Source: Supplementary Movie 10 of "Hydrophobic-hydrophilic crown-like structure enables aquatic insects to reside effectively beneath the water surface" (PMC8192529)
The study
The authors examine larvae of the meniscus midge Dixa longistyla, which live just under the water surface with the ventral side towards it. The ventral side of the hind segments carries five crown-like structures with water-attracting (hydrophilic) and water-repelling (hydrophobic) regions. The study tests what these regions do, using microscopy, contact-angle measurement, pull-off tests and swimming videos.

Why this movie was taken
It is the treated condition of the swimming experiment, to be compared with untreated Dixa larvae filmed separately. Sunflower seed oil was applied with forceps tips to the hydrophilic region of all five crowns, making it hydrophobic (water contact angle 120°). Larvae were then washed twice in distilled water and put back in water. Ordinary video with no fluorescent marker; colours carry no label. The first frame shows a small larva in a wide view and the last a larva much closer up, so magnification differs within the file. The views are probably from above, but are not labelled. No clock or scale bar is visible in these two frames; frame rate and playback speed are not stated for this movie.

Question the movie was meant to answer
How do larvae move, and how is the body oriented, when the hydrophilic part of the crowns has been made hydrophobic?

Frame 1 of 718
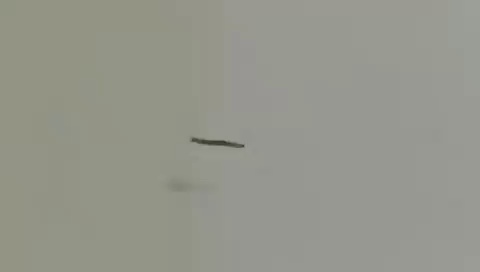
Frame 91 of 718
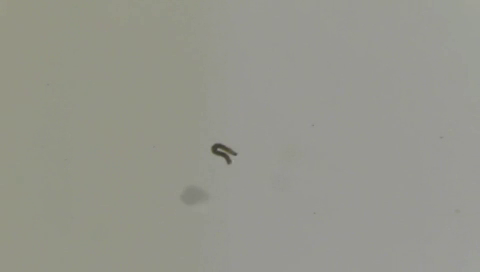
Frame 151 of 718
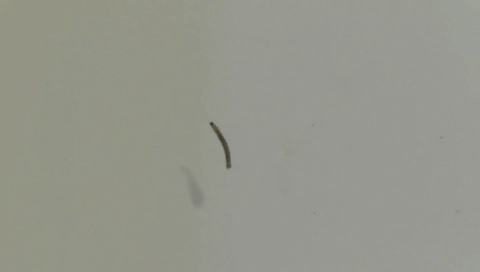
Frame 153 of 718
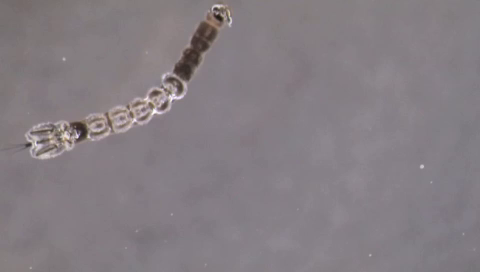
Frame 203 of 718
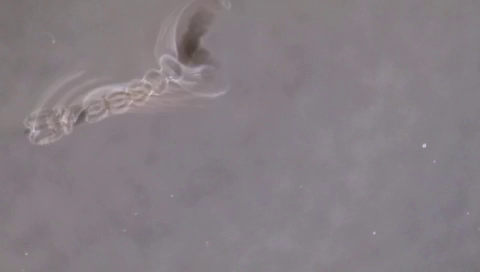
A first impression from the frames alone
The hind-body shadow changes shape with stroke phase. Seen: the shadow is faint at 1, a broad oval with a bright spot at one or both ends at 82 and 103, and a teardrop tapering toward the head at 143-151. The body is nearly straight or gently bowed in all of these, so body outline alone does not explain the change. Established: a curved water surface refracts light into dark patches with bright edges. Inference: the oiled hind body may deepen a surface dimple just after a stroke and then settle, so the shadow could act as a readout of vertical load or depth. A change in tilt or depth is an alternative.

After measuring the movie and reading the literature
A larva's shadow shows the water surface bending
In one oil-treated midge larva, four of five swimming strokes were followed by a swollen, bright-edged shadow that then shrank, as expected if the water surface above the animal is briefly dented more and then relaxes.

Two decisive tests are missing and cannot be run from the files: a side view of this larva during its strokes, and an untreated larva under the same lamp and water depth. What follows concerns one oiled larva.

A Dixa larva is denser than water and hangs from the surface by its hind crowns, so it should dent the surface. A dented surface spreads light and casts a dark patch with a bright edge. The first reader saw the shadow change while the body stayed straight and suspected a deepening hind dimple.

The change is real. Bright-rimmed ovals follow 4 of 5 strokes and shrink afterwards; the first stroke gives none. Body area stays at 232±5 px while shadow area spans 316-544 px.

The cause can be partly tested inside the movie. If more light were blocked, total missing light should rise with darkness and rims should not brighten. Instead, darkness and rim brightness fall together in 4 of 4 relaxations, while net missing light goes up in two and down in two. Pooled, net is independent of darkness in windows of 34 and 40 px (slopes 0.03, -0.04), but not at 22 or 26 px, which cut off the rim. Refraction by a curved surface is the best account. It is inferred from light, not measured as surface height, and residual waves may contribute.

The reader's location is not supported as stated. Measured at fixed distances from the hind tip, the front part of the shadow widens more than the hindmost part in 4 of 4 bouts, but the hind part also widens in 3 of 4, by 24% in one. So the dent grows along the body, weighted to the front. That the front body levels after a stroke and then droops is untested; it fits side views of other larvae, although the treated larva in Fig. 6h droops less than the control.

An oil effect cannot be claimed. Neither of two untreated movies shows the oval, yet their shadows fall half as far from the body.

The paper describes surface curvature under pulling and movement and prints these shadows in Fig. 6i without comment. Fig. 8 and Supplementary Fig. 2 do not address it. The peer-review file is unreadable as decoded. The nearest papers opened, PMC10669063 and PMC13020661, already use bright-rimmed shadows to measure water-strider leg load. What is left is a modest new case below the surface. Synchronised side and shadow views of oiled and untreated larvae at one depth would settle it.

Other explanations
1. Plain shadow altered by tilt or depth alone. For: front body droops at rest in other larvae. Against: cannot brighten rims above background; bright excess present after 4 of 5 strokes and falls with dark in 4 of 4. 0.05 as sole cause.
2. Bend or roll. For: the paper reports rotation of hind segments. Against: body area constant, ovals with straight body. 0.03.
3. Compression or exposure. For: frame 1 is blocky and the opening frames were excluded. Against: rims up to 14 grey levels, repeated in four bouts. 0.02.
4. Residual waves from the stroke. For: brief decay, and the effect differs between strokes. Against: smooth, one-signed, body-aligned shape. No surface-height data to exclude it. 0.15 as contributor.
5. Oil-specific effect. For: only the treated movie has bright-rimmed ovals; width ratio to body 2.36 vs 1.54 (Movie 9) and 1.41 (Movie 8). Against: shadow offset 0.97 body lengths vs 0.46 and 0.47; a longer throw alone would widen it. One treated larva in this view. Unresolved.

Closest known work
PMC10669063 (opened, passages read): water-strider legs; dark shadow with bright perimeter, area calibrated to load. Same physics and readout; differs in animal, standing above the surface, and calibration. PMC13020661 (opened, passages read): shadow area tracks leg load during turning. Both credit Zheng et al. 2016 (Langmuir), not opened. PMC10655829 (opened, passages read): force from dimple shape. PMC8192529, the source: surface curvature, no shadow analysis. Left as new: the same effect in one larva hanging below the surface, varying after strokes. Ten or fewer searches of open papers cannot show that it is unpublished.

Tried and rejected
Treated-versus-control shadow width as an oil effect: confounded by twice the shadow offset. Earlier statement that the hind quarter hardly changes: withdrawn, because fixed-distance widths show hind widening in 3 of 4 bouts, 24% in bout 4. Quarter widths (1.10, 1.35, 1.87, 1.89) overstated the front change because shadow length differs between states. Flux windows of 22-26 px clip the rim and fail to show constancy. Control segmentation in a check printed no numbers and was replaced. Fig. 6i head labels alternate and were not used; the dark-tipped end was used. Force was not calculated: depth, lamp and scale unknown.

